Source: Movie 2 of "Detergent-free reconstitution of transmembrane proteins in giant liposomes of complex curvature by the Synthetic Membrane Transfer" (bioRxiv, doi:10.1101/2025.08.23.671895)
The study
The authors develop a way to put transmembrane proteins into giant unilamellar vesicles (GUVs, cell-sized synthetic liposomes) without detergent. Protein held in styrene-maleic acid (SMA) polymer particles is included in the inner solution while GUVs form by inverted emulsion. They combine this with DNA "nanostars" that reshape the GUVs.

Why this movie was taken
It belongs to the experiments combining Mic10 with membrane deformation. Mic10 is a hairpin protein of the mitochondrial inner membrane; here it is purified Drosophila Mic10b fused to split GFP. There are no cells. GUVs were made in hyperosmotic conditions with cholesterol-functionalized nanostars in the outer buffer, and the GUV of interest is shaped into a chain of dumbbells, i.e. rounded lobes joined by narrow membrane necks. Single panel, epifluorescence time lapse: brightfield (grey) merged with GFP from Mic10 (green). Acquired at 1/3 frame per second (one frame every 3 s). No scale bar or clock is visible in the frames seen. The file opens with a text card, which is not data.

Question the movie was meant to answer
How is the Mic10 signal distributed over the deformed GUV, and does this distribution change over time?

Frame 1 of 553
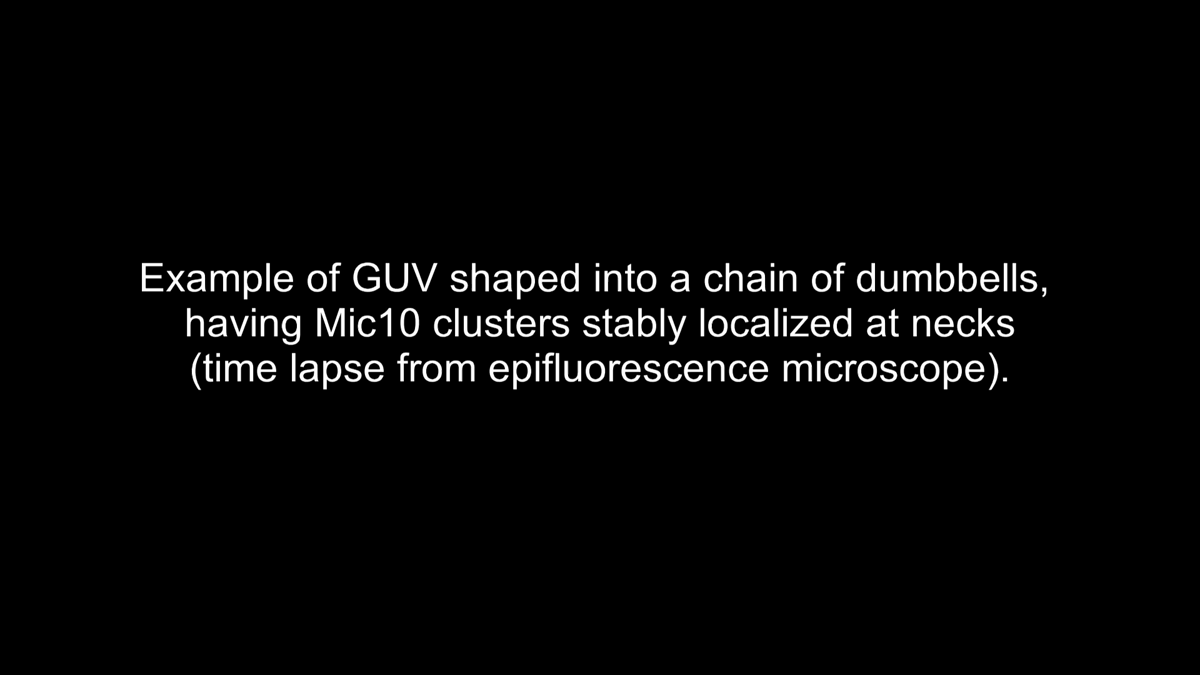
The system is a cell-free membrane: a giant liposome carrying Mic10, a small hairpin protein that in mitochondria helps form crista junctions, the narrow, strongly curved necks where cristae meet the inner boundary membrane. In other work, Mic10 oligomerises through glycine-rich motifs in its transmembrane segments, and these oligomers bend membrane. Here Drosophila Mic10b enters the bilayer from SMA particles, and its split-GFP tag reports where the protein sits. Hyperosmotic conditions leave the vesicle with spare membrane for its volume, while cholesterol-anchored DNA nanostars bind the outer leaflet and probably impose curvature, so that the vesicle can adopt rounded lobes joined by necks without any cellular machinery.

The experiment asks whether Mic10 spreads over the lobes or gathers at the necks, and whether it stays there. Free membrane proteins would normally diffuse across a vesicle within seconds to minutes, so lasting foci would imply curvature preference, self-assembly, trapping by the neck, or a combination. GFP alone cannot separate these, nor distinguish inserted protein from aggregates.

No vesicle is visible yet: this frame is only a title card, stating that Mic10 clusters stay at necks. That is the authors' conclusion, so the membrane's starting state remains to be seen.

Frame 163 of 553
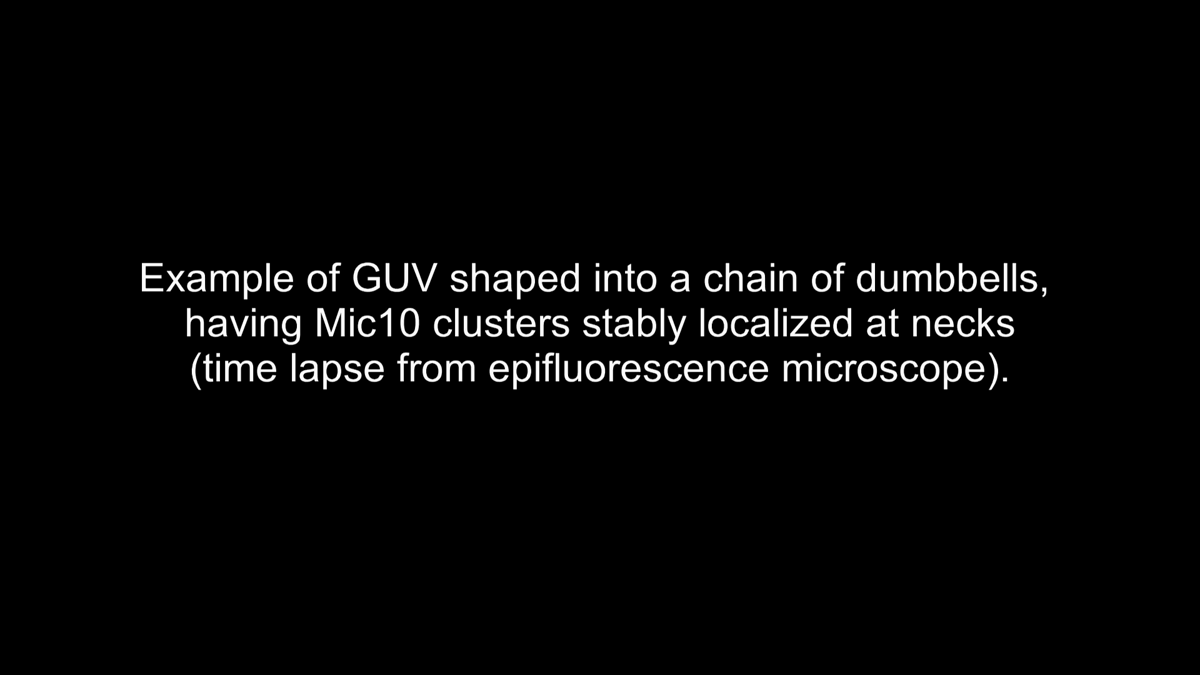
The vesicle and its Mic10 are still unseen: the title card fills this frame as it did the first, so nothing can yet be said about where the protein sits or whether it moves. The unchanged card is not evidence of stable clusters, and the file frames it occupies should not be counted as 3 s steps of membrane time.

When the vesicle appears, the useful test will be whether Mic10 foci keep their place at the necks while the lobes shift and fluctuate. Foci that move with their necks would support retention there, whereas foci that wander over the lobes or exchange between necks would argue for free diffusion.

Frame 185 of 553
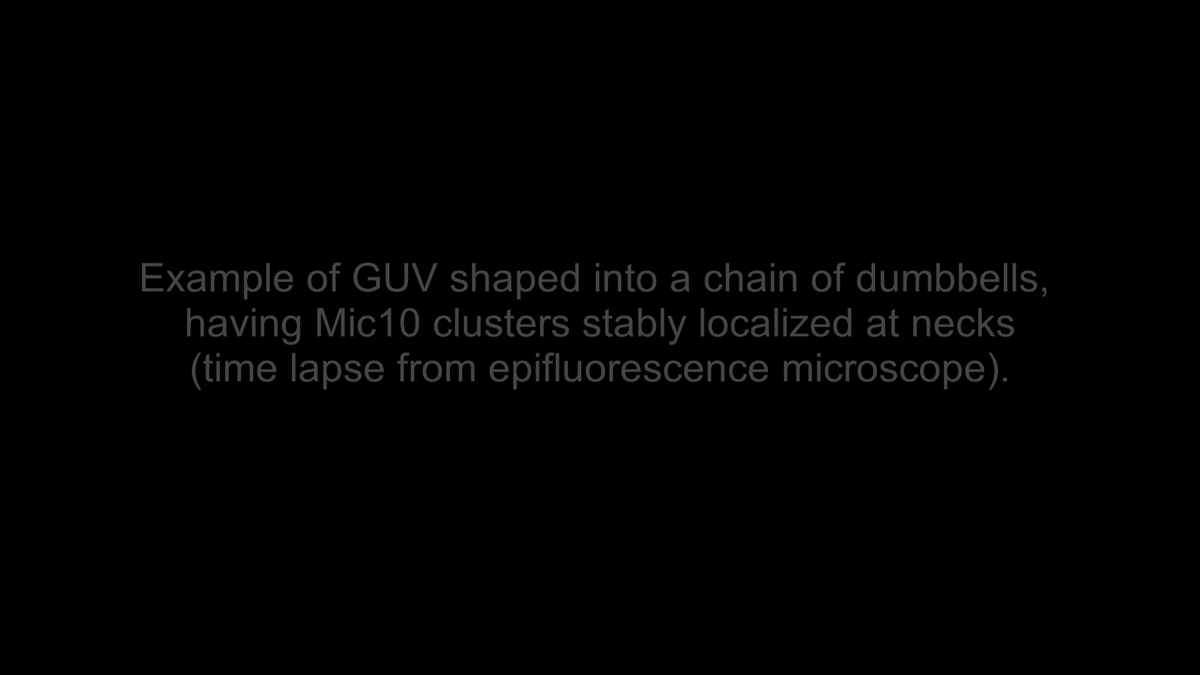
The vesicle and its Mic10 remain out of view, because the only change over this interval is the title card fading out. The dimming is an edit to the movie, so it says nothing about GFP bleaching or loss of Mic10 from the membrane, and no membrane time has passed that can be measured.

The first frames of the vesicle will therefore set the baseline. Mic10 may already be clustered at the necks by then, since the liposome was made and deformed beforehand. In that case the movie can test whether clusters persist at necks, but not how they got there: Mic10 could have been drawn to existing curvature, or a neck could have formed where a cluster already sat.

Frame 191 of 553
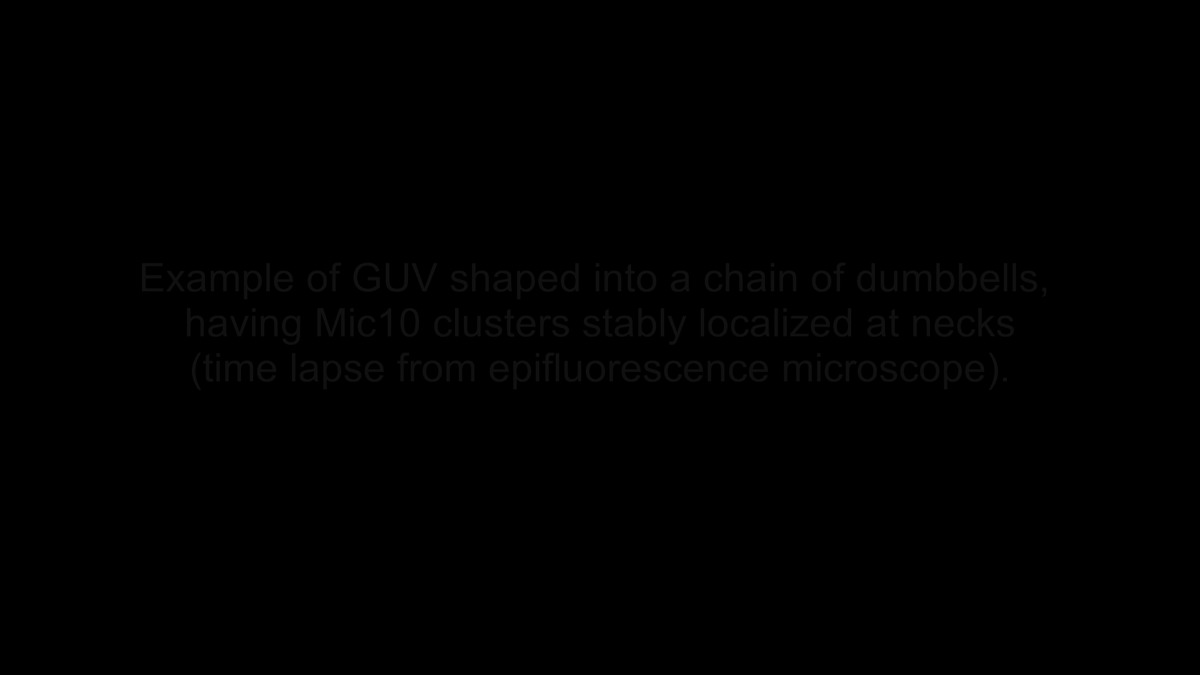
The vesicle and its Mic10 have still not appeared: the title card has almost faded to black, and no membrane or GFP signal lies beneath it even when the frame is brightened. This interval therefore adds nothing about the protein's distribution or its stability.

Once the vesicle is visible, the brightness of the lobes will matter as much as the foci. A dim, continuous GFP rim on the lobes would suggest a dispersed Mic10 pool that could exchange with clusters at the necks. Dark lobes with bright necks would mean that most detectable protein is in the clusters, whether as curvature-seeking oligomers or as aggregates lodged there. Because epifluorescence also collects out-of-focus light, and two membranes lie close together at a neck, a modest brightening there need not mean enrichment; compact foci much brighter than the lobe membrane would be stronger evidence.

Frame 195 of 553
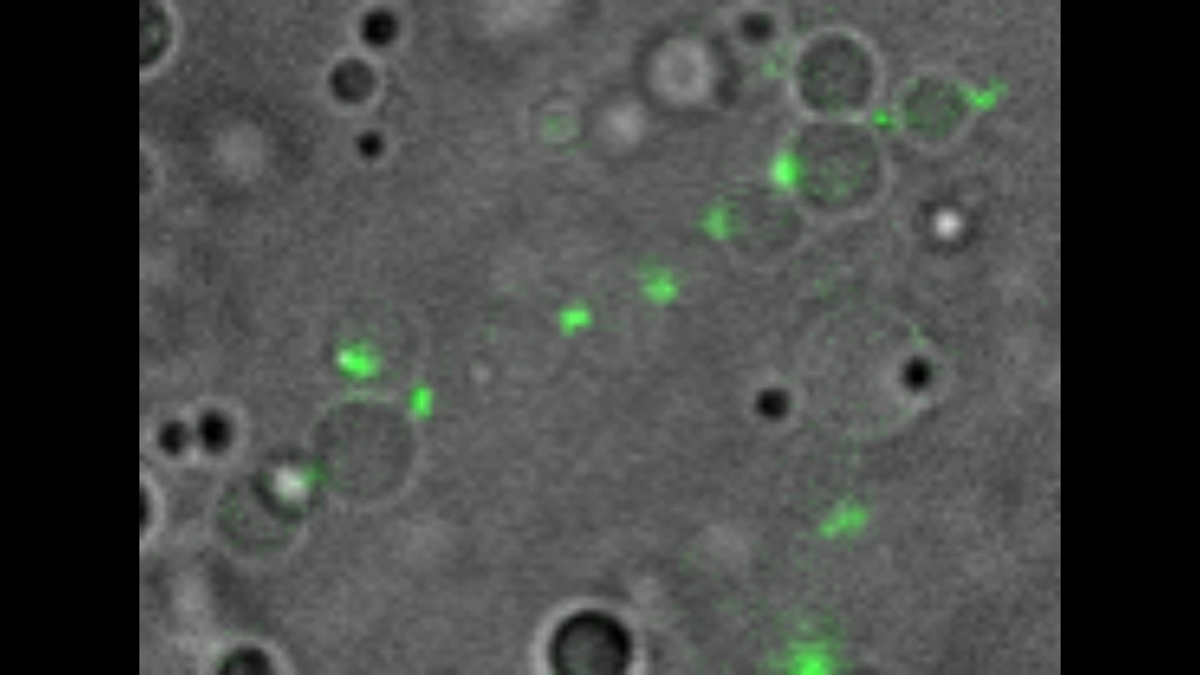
The vesicle is already divided into a chain of rounded lobes, and most of its detectable Mic10 is already gathered into compact foci. Several foci sit where neighbouring in-focus lobes meet. Others continue along the line of the chain where the lobes are too faint or out of focus to show whether a neck is present. Not every cluster can be assigned to a neck: one bright focus lies on a faint round membrane beside the lower large lobe, out of line with the chain, and another sits on the outer side of the small lobe that ends the chain at the top, where no further lobe is visible.

The lobes carry only weak, speckled GFP, far dimmer than the foci, so doubled membrane at a neck is unlikely to explain the contrast alone. Some of that haze could be uninserted protein in the lumen, since Mic10 was loaded in the inner solution. Saddle-shaped necks probably favour Mic10 oligomers, but aggregates lodged there would look similar. This is the baseline for judging persistence; how the clusters arrived was not recorded.

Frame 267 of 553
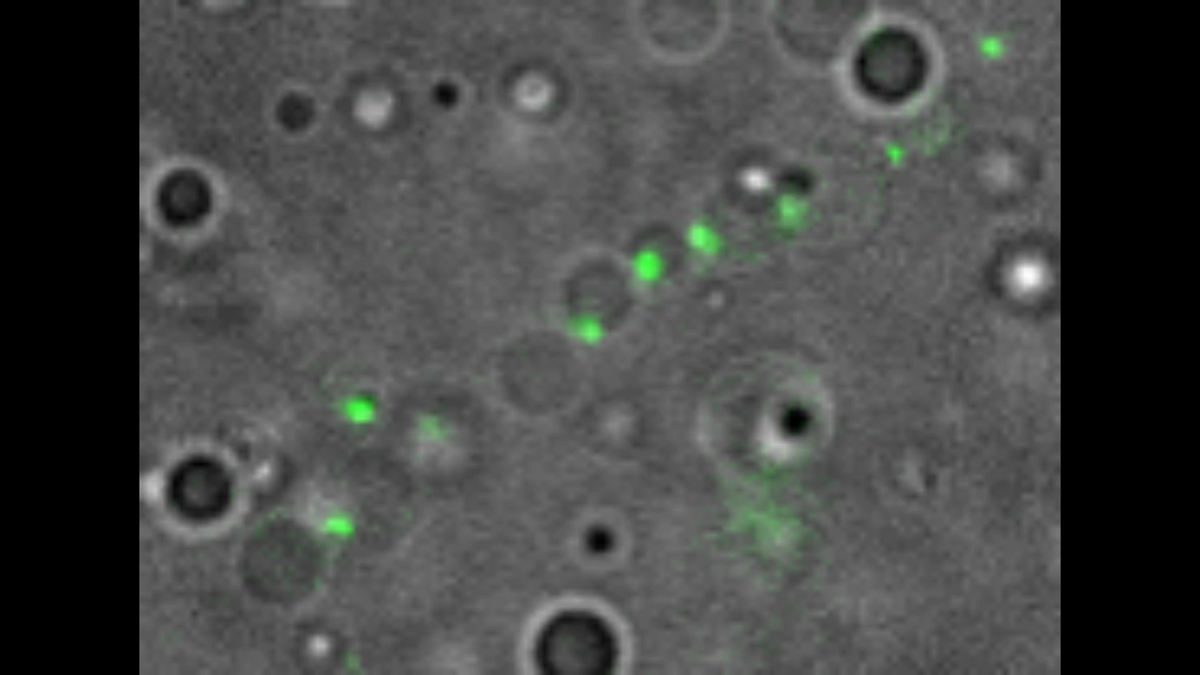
Mic10 stays gathered at the necks while the chain itself moves. Four bright foci along the middle of the chain keep their order as it flexes and drifts. When intervening lobes come into focus, these foci lie at their junctions, including the two nearest the chain's centre that I could not assign earlier, so those are now best read as neck clusters. None of the four is seen to merge, split or wander over a lobe, and the lobe membrane stays dim. Clusters that blurred midway sharpened again, so the dimming was defocus rather than Mic10 dispersing. Each acquisition is held for six file frames, so only about 36 s of membrane time have passed.

This still favours retention over free diffusion of whole clusters: on an undeformed spherical vesicle in the same study, Mic10 clusters change place along the membrane between acquisitions 3 s apart. Mic10 oligomers may prefer the neck's curvature, or large assemblies may be unable to leave once a neck holds them; individual molecules could still exchange unseen. The bright cluster beside the lower large lobe changes position relative to that lobe and seems to ride on a separate faint vesicle, so self-association or aggregation can probably hold Mic10 together without a neck, unless a small bud there is unresolved.

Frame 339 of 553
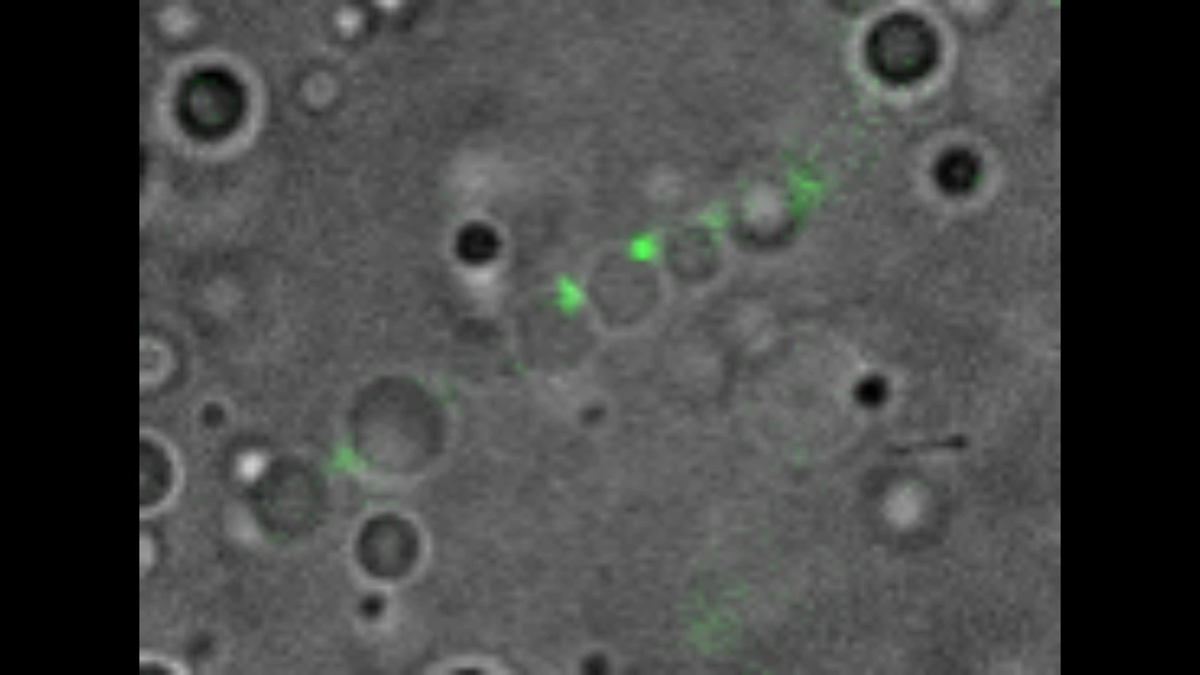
Mic10 remains held at the necks as the chain bends and tumbles through focus, and the retention also holds at its lower end. There the large lobe comes back into focus with one Mic10 focus at its junction with the terminal lobe and another toward the next small lobe, and both move with those junctions. The four mid-chain foci also keep their order, and no lobe visibly fuses or pinches off. One neck is an exception: the other junction of that small lobe, toward mid-chain, shows almost no GFP even when both lobes are sharp and the necks around it are bright, so clusters do not form, or do not stay, at every neck.

The vesicle has now been followed for about 72 s, long enough for freely moving clusters to change place many times. GFP over the whole field has also weakened to about half, which points to bleaching, while the rapid fading and sharpening of single foci is defocus; neither shows dispersal. The cluster on the faint vesicle beside the lower lobe lies clear of the chain before it is lost from view. Another bright Mic10 body drifts away from any visible neck, so Mic10 can aggregate without one, and aggregates trapped at necks remain possible.

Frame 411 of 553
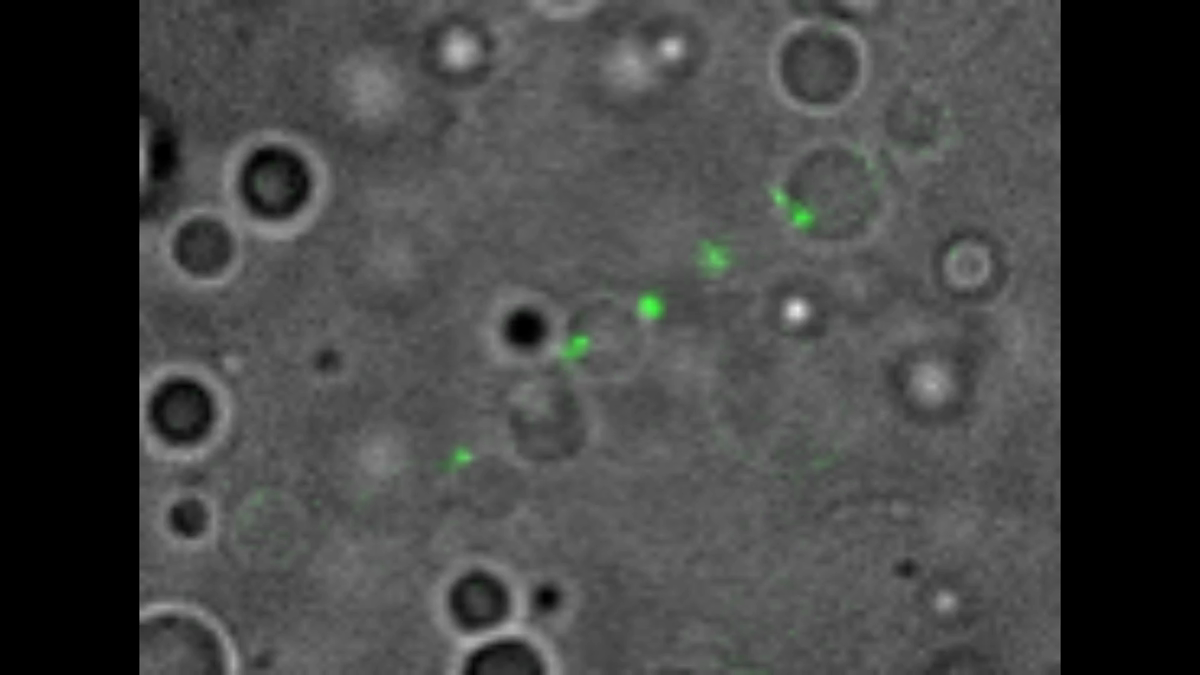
Mic10 remains clustered at the necks, and retention extends along nearly the whole chain as its ends return to focus. At the upper end, the large lobe and the smaller terminal lobe are sharp again, with a weak Mic10 focus at their junction and more signal at the large lobe's other neck. At the lower end, the foci on both sides of the large lobe stay with their junctions until that end blurs. The neck between that lobe and the terminal lobe is now clearly drawn out: its Mic10 resolves at times into two spots across the gap, one beside each lobe, probably marking the two ends of a short membrane tube. Mic10 there may hold both curved mouths of the tube, or one assembly may have spread along it.

The main clusters keep their order through repeated defocus, and none visibly migrates across a lobe, now for about 108 s. At the end a smaller second spot appears close to the inner neck of the upper large lobe, perhaps a separate Mic10 assembly or part of the neck cluster seen at a new tilt; a true split is unproven. Retention at so many necks argues against chance placement, but curvature preference and trapped aggregates remain indistinguishable.

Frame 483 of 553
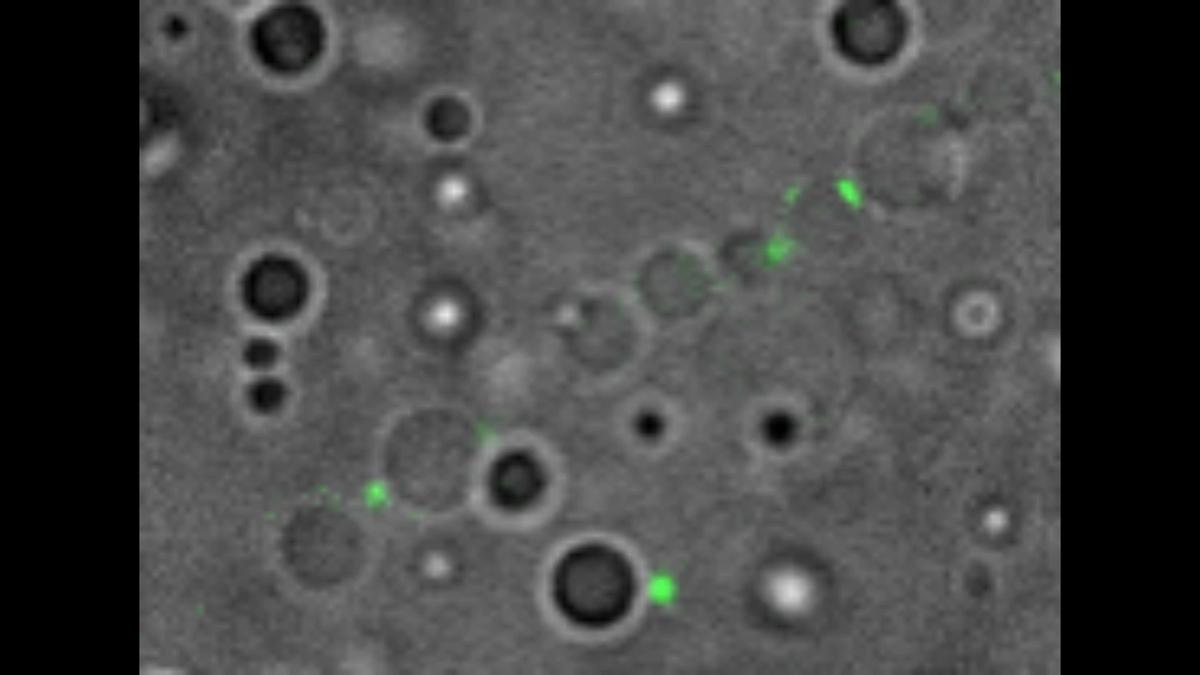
The main Mic10 clusters stay at their necks through most of this interval, while the chain keeps flexing and drifting as a connected string. The upper large lobe's outer neck, where Mic10 looked weak, repeatedly sharpens into a distinct focus, and both necks of the lower large lobe keep their Mic10. The lower one again shows two spots across the gap to the terminal lobe, as expected if a short tube joins them.

A smaller Mic10 spot also turns up several times on the flank of the lobe next to the upper large lobe, away from both of that lobe's necks, while the bright neck clusters stay in place. It is probably a minor mobile cluster, and the second spot seen near the neck earlier may have been the same one; its intermittent visibility prevents a continuous track. Retention at necks is therefore strong but not complete.

At the end, about 144 s in, two mid-chain necks that carried clusters shortly before show almost no GFP, although their neighbouring lobes are in focus. The clusters have probably rotated out of the focal plane, as in earlier fading, but loss or displacement cannot yet be excluded. No lobe visibly brightens enough to indicate dispersal.

A bright Mic10 body also lies beside a separate round vesicle with no neck visible, so trapped aggregates remain plausible.

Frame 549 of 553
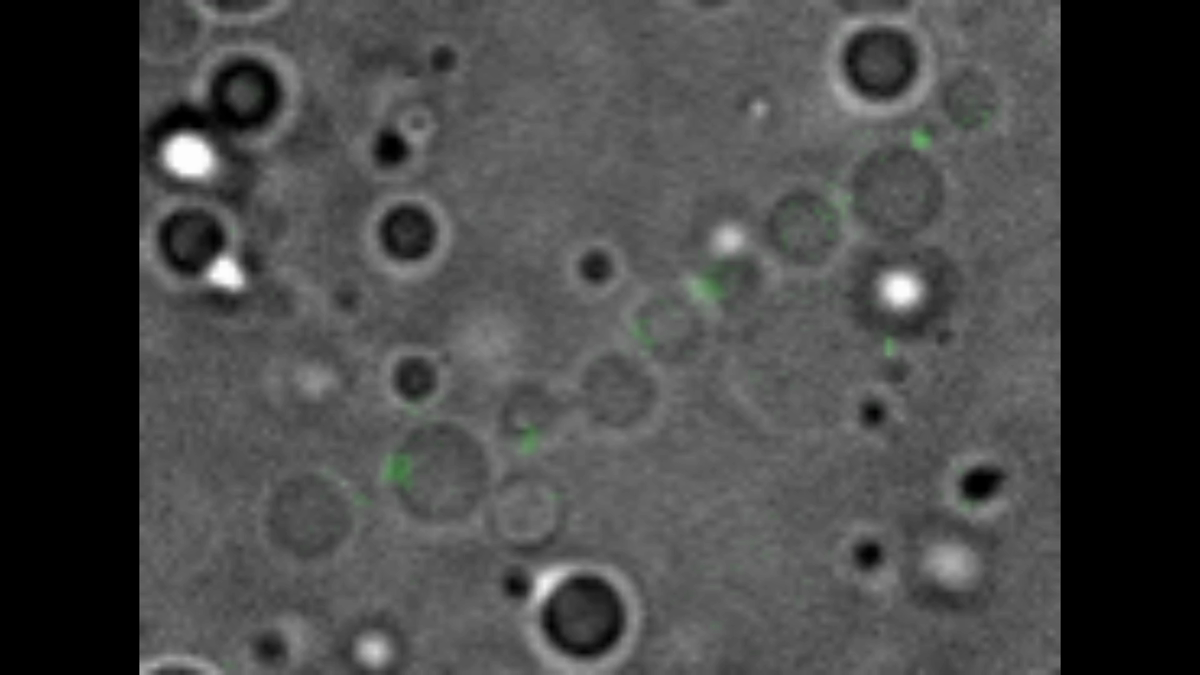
Mic10 stays at the necks to the end of the recording, and the uncertain loss from mid-chain is resolved: both dark necks regain clear foci in the next acquisition, 3 s later, so those clusters had left the focal plane and had not dispersed. By now nearly the whole chain is in view as a connected string, with signal still at both ends and at several inner junctions. Retention spans just under 3 minutes.

Retention is not equal everywhere. The junction between the small lobe above the lower large lobe and its next mid-chain neighbour still shows almost no GFP with both lobes sharp, as it did early on, so curvature alone may not guarantee a cluster. The small spot on the flank of the lobe next to the upper large lobe is seen again, away from its necks. Signal between the lower large and terminal lobes is drawn out across their gap, probably Mic10 along a short tubular neck. Many foci are dimmer, without matching brightening of the lobes. GFP between the foci has itself fallen to about a quarter of its starting level, so bleaching probably explains much of the loss and defocus the rest.

The movie thus supports stable retention of most clusters at necks; whether curvature preference, self-assembly or trapped aggregates causes it remains open.

